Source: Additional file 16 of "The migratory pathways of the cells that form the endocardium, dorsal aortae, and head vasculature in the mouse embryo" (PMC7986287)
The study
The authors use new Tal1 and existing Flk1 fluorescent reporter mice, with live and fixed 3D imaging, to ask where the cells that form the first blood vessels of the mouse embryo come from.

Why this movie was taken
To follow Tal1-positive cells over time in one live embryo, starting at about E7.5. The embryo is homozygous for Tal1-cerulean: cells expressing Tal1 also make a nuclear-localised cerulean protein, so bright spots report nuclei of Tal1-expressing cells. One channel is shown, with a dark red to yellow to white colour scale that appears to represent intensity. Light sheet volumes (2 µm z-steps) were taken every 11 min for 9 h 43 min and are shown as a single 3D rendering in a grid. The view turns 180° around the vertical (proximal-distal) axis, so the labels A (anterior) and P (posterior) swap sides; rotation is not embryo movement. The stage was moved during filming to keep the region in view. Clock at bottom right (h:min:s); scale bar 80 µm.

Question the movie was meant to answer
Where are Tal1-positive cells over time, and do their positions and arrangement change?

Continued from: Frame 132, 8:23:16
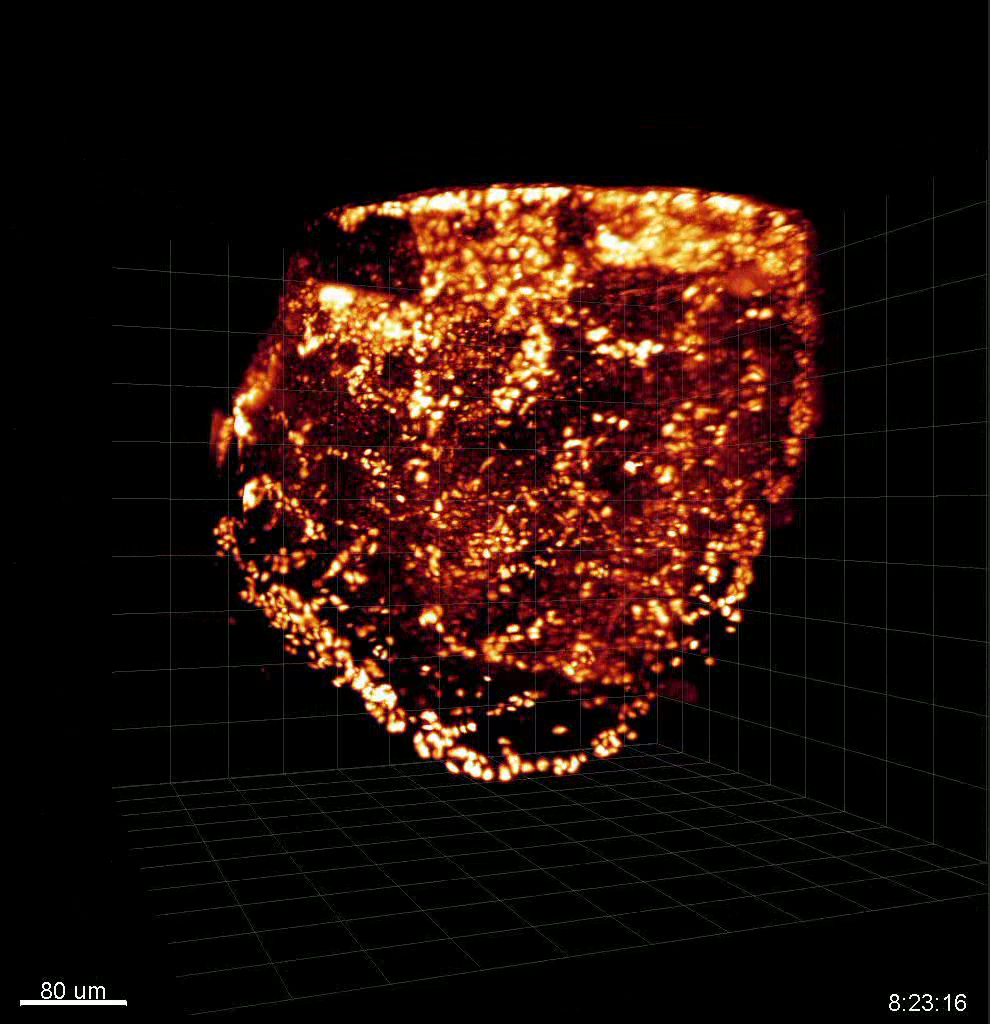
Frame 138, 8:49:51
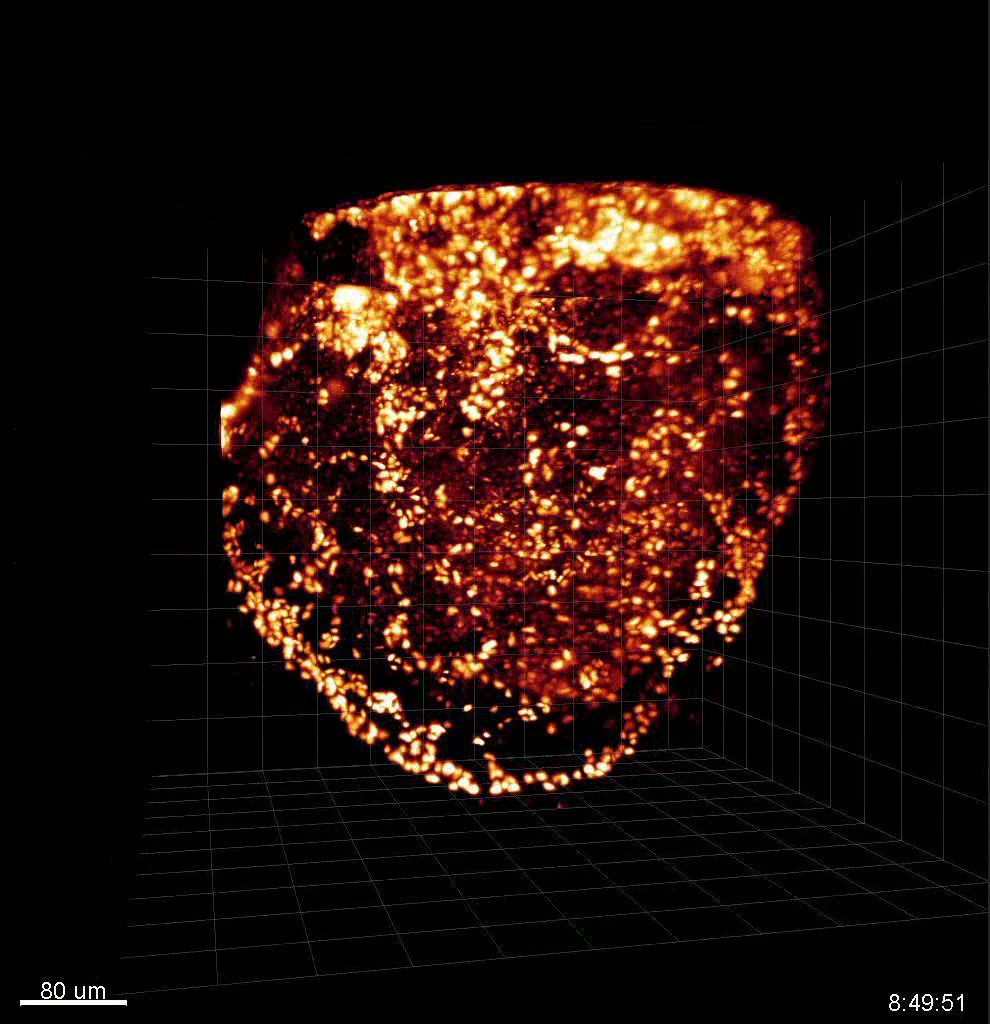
Tal1-positive cells keep their cord-like border around the distal tip, while proximal flank groups probably continue to tighten into network elements. The short transverse cluster sharpens, over successive volumes, into a thin, nearly continuous row that now bends proximally at one end. Below the bright proximal patch, loose nuclei build up in two steps into a more continuous column beside the persistent elongated cluster. End-to-end gathering of angioblasts would explain both, but the turning view could also stack nuclei from different depths, and the column is too recent to trust.

The thick distal band resolves into a slimmer marginal line with separate clusters just inside it. This fits the earlier view that it was superimposed wings, not fusion. The short oblique row inside the tip arc breaks into scattered nuclei, so I was too confident in it as a lasting alignment.

The tip lies about 10 µm farther distally, again in step with the margin's sustained advance. Movement of single cells out of the proximal domain cannot be judged from this angle.

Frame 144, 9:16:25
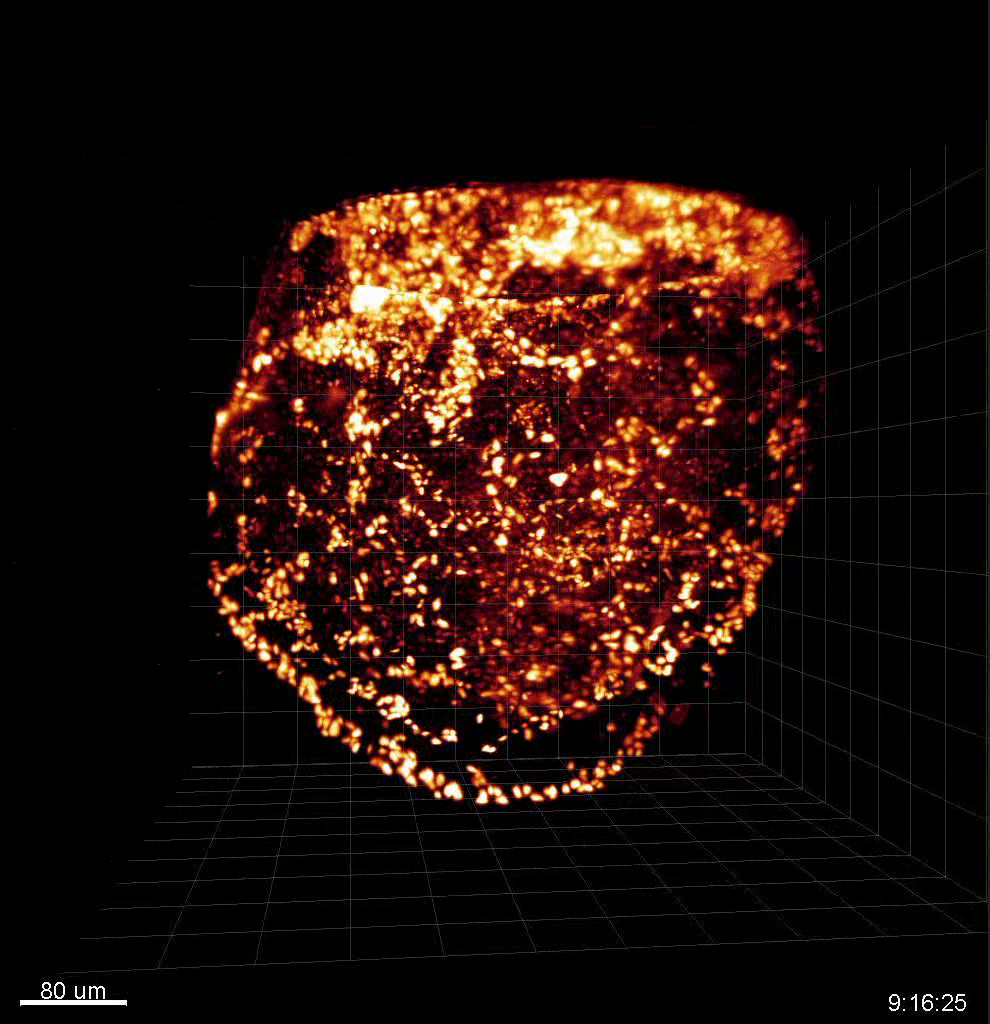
Tal1-positive cells on the proximal flank are probably still condensing into cords, but unevenly. The elongated cluster tightens over successive volumes into a compact, oblique strand that tapers distally and remains joined to the proximal domain, which makes it one of the better candidates for a real angioblast cord. The thin transverse row also persists. By contrast, the column below the bright patch opens into short segments, and a fine oblique row appears abruptly beside it and then holds, so cells have regrouped or overlapping layers have separated; my caution about that column was warranted.

Distally, the marginal line thins almost to single file around the tip, and the clusters just inside it now read as a second, looser arc across a dark crescent. As the view turns, the two lines shift in opposite directions over much of their length, so they are probably borders of the two wings at different depths, pulled apart by rotation, rather than one cord splitting. The tip lies only about 5–10 µm farther distally, too little in this interval to judge movement on its own.

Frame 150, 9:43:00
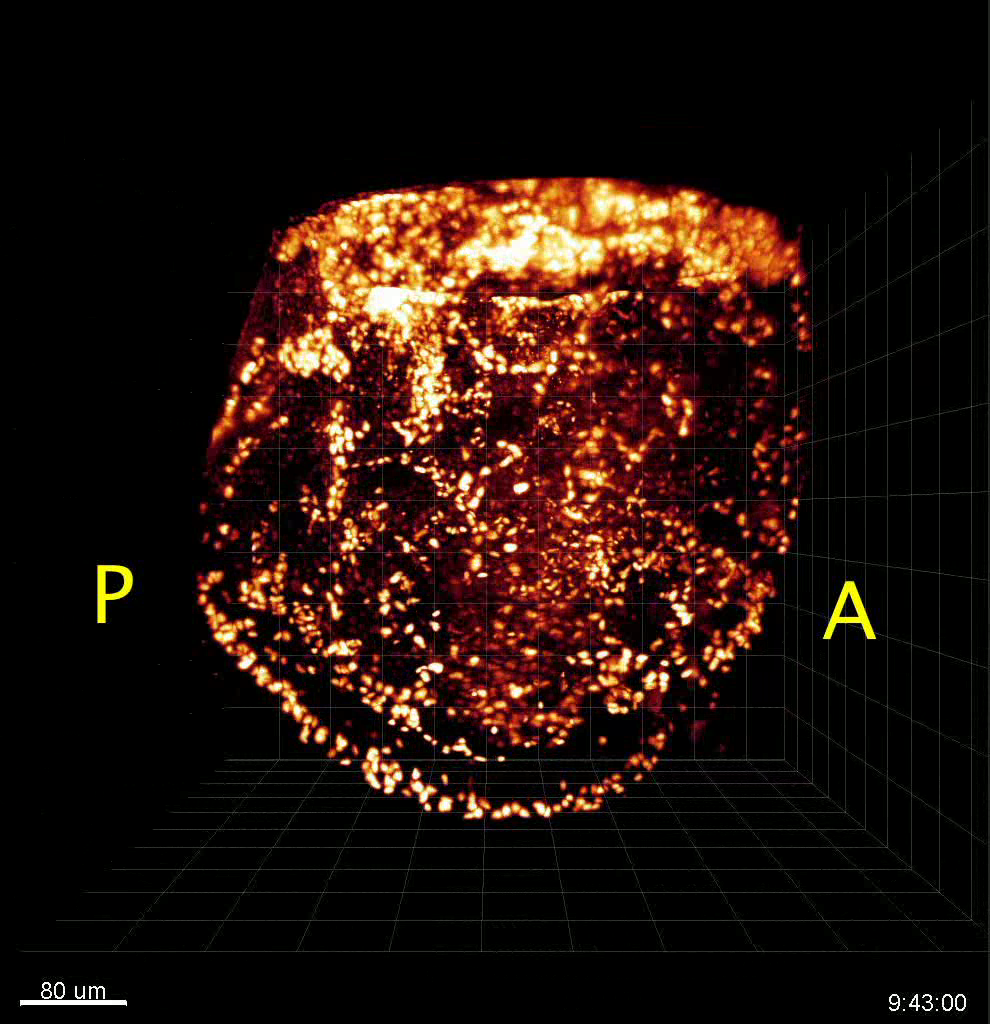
Tal1-positive cells end the movie as a probable early vascular network, with nuclei in cords and clusters around sparsely labelled gaps. Below the bright proximal patch, the posterior column that had opened into short segments becomes nearly continuous again and stays so to the end, so I gave its break-up too much weight. The oblique strand stays joined to the proximal domain and narrows as it turns more upright. The transverse row also holds, while the fine oblique row now seems to meet a thin line from the column. That link is too recent to distinguish from overlap in the turning view.

Distally, the tip line and inner arc persist, with the tip about 10 µm farther on. They are probably the paired dorsal aortae forming, which is how the authors label this margin in the same embryo.

Across the movie, scattered nuclei give way to beaded alignments, most convincingly along the wing borders. The turning view hides where those cells came from. In the authors' fixed-angle tracks (Additional file 17), cells starting at the edge of the yolk sac's dense domain travel some 250–350 µm into this border, so immigration from the yolk sac is the better-supported source for at least part of it. Local recruitment of embryonic angioblasts is not excluded.

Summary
In the gastrulating mouse embryo, mesoderm leaves the primitive streak and some of it switches on Tal1, a regulator of blood and endothelial fate. At 0:00, Tal1-positive cells form a dense proximal domain, probably yolk sac mesoderm with forming blood islands, and scattered distal nuclei. By 4:04 the turning view shows two lateral wings beside a sparsely labelled midline strip. From about 4:50, nuclei form beaded lines, first along one wing's inner border; by 6:15 this border chain reaches the wing tip. At 8:01 and 9:43 the tip carries an arc of nuclei, while the flank shows strands, clusters and gaps. Smaller rows often dissolved, suggesting rearrangement or projection overlap. The probable process is angioblasts moving distally and assembling into primitive cords, with the border probably becoming the dorsal aortae; nuclear label cannot show contacts or lumens. The distal limit advances steadily by roughly 200 µm, about 20 µm/h, and the authors' unrotated view of the same embryo shows at least as much, so it is not a rotation effect. Growth and embryo shift are still included in that figure. Much proximal tissue left view at about 5:08.

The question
Partly answered by this movie, further by its companions. Tal1-positive cells occupy the proximal domain and both flanks throughout, with a sparsely labelled midline (4:04). Their arrangement changes from scattered distal nuclei (0:00) to border chains and a distal arc (6:14, 8:01, 9:43), and their range extends distally. Although the first and last frames here show opposite flanks, a fixed-angle view of the first flank (Additional file 17) shows the same change, so it is real. This rendering cannot show which cells moved. In the authors' tracks of the same embryo, cells from the edge of the yolk sac's dense domain travel some 250–350 µm, at a net 0.4–0.6 µm/min in projection, to the border labelled dorsal aorta; others move to the anterior rim labelled endocardium (file 19), and some are described as returning to the yolk sac (file 18). The different directions and distances argue against simple drift of the whole embryo. Migration from the yolk sac therefore contributes, and in chick, angioblasts from extraembryonic and lateral plate mesoderm also reach endocardium and aorta (PMC5400512). Additional cells that switch on Tal1 locally are not excluded.

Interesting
1. The sparsely labelled arch is posterior: the near surface turns from the posterior label's first side toward its final side (4:04 to 9:43). I am fairly sure of the position and less sure of the cause. Cells at the streak may lack Tal1 until they move laterally, but a similar dark midline lies anteriorly in this embryo (file 19) and in a fixed E7.5 embryo (file 3), so a general midline exclusion is also possible. Imaging Tal1-cerulean with Brachyury and a notochord marker, and tracking cells at the wing edges, would separate these.

2. The distal border chain lasts while flank rows come and go (6:14 to 9:43), and tracked cells stop their long distal run there. The border may capture or stabilise arriving angioblasts, perhaps through VEGF or matrix. Persistence is fairly secure; the mechanism is a guess. Track nuclei with a Flk1 membrane reporter, stain fibronectin, and inhibit VEGF signalling.

3. Border nuclei look about twice as bright as flank nuclei at 8:01, and the difference is smaller at 9:43, so Tal1 levels may be higher in cells joining cords. I am unsure, since depth, crowding and display saturation also alter brightness. Normalise cerulean to a ubiquitous nuclear reporter in tracked cells, and check Tal1 protein in fixed embryos.

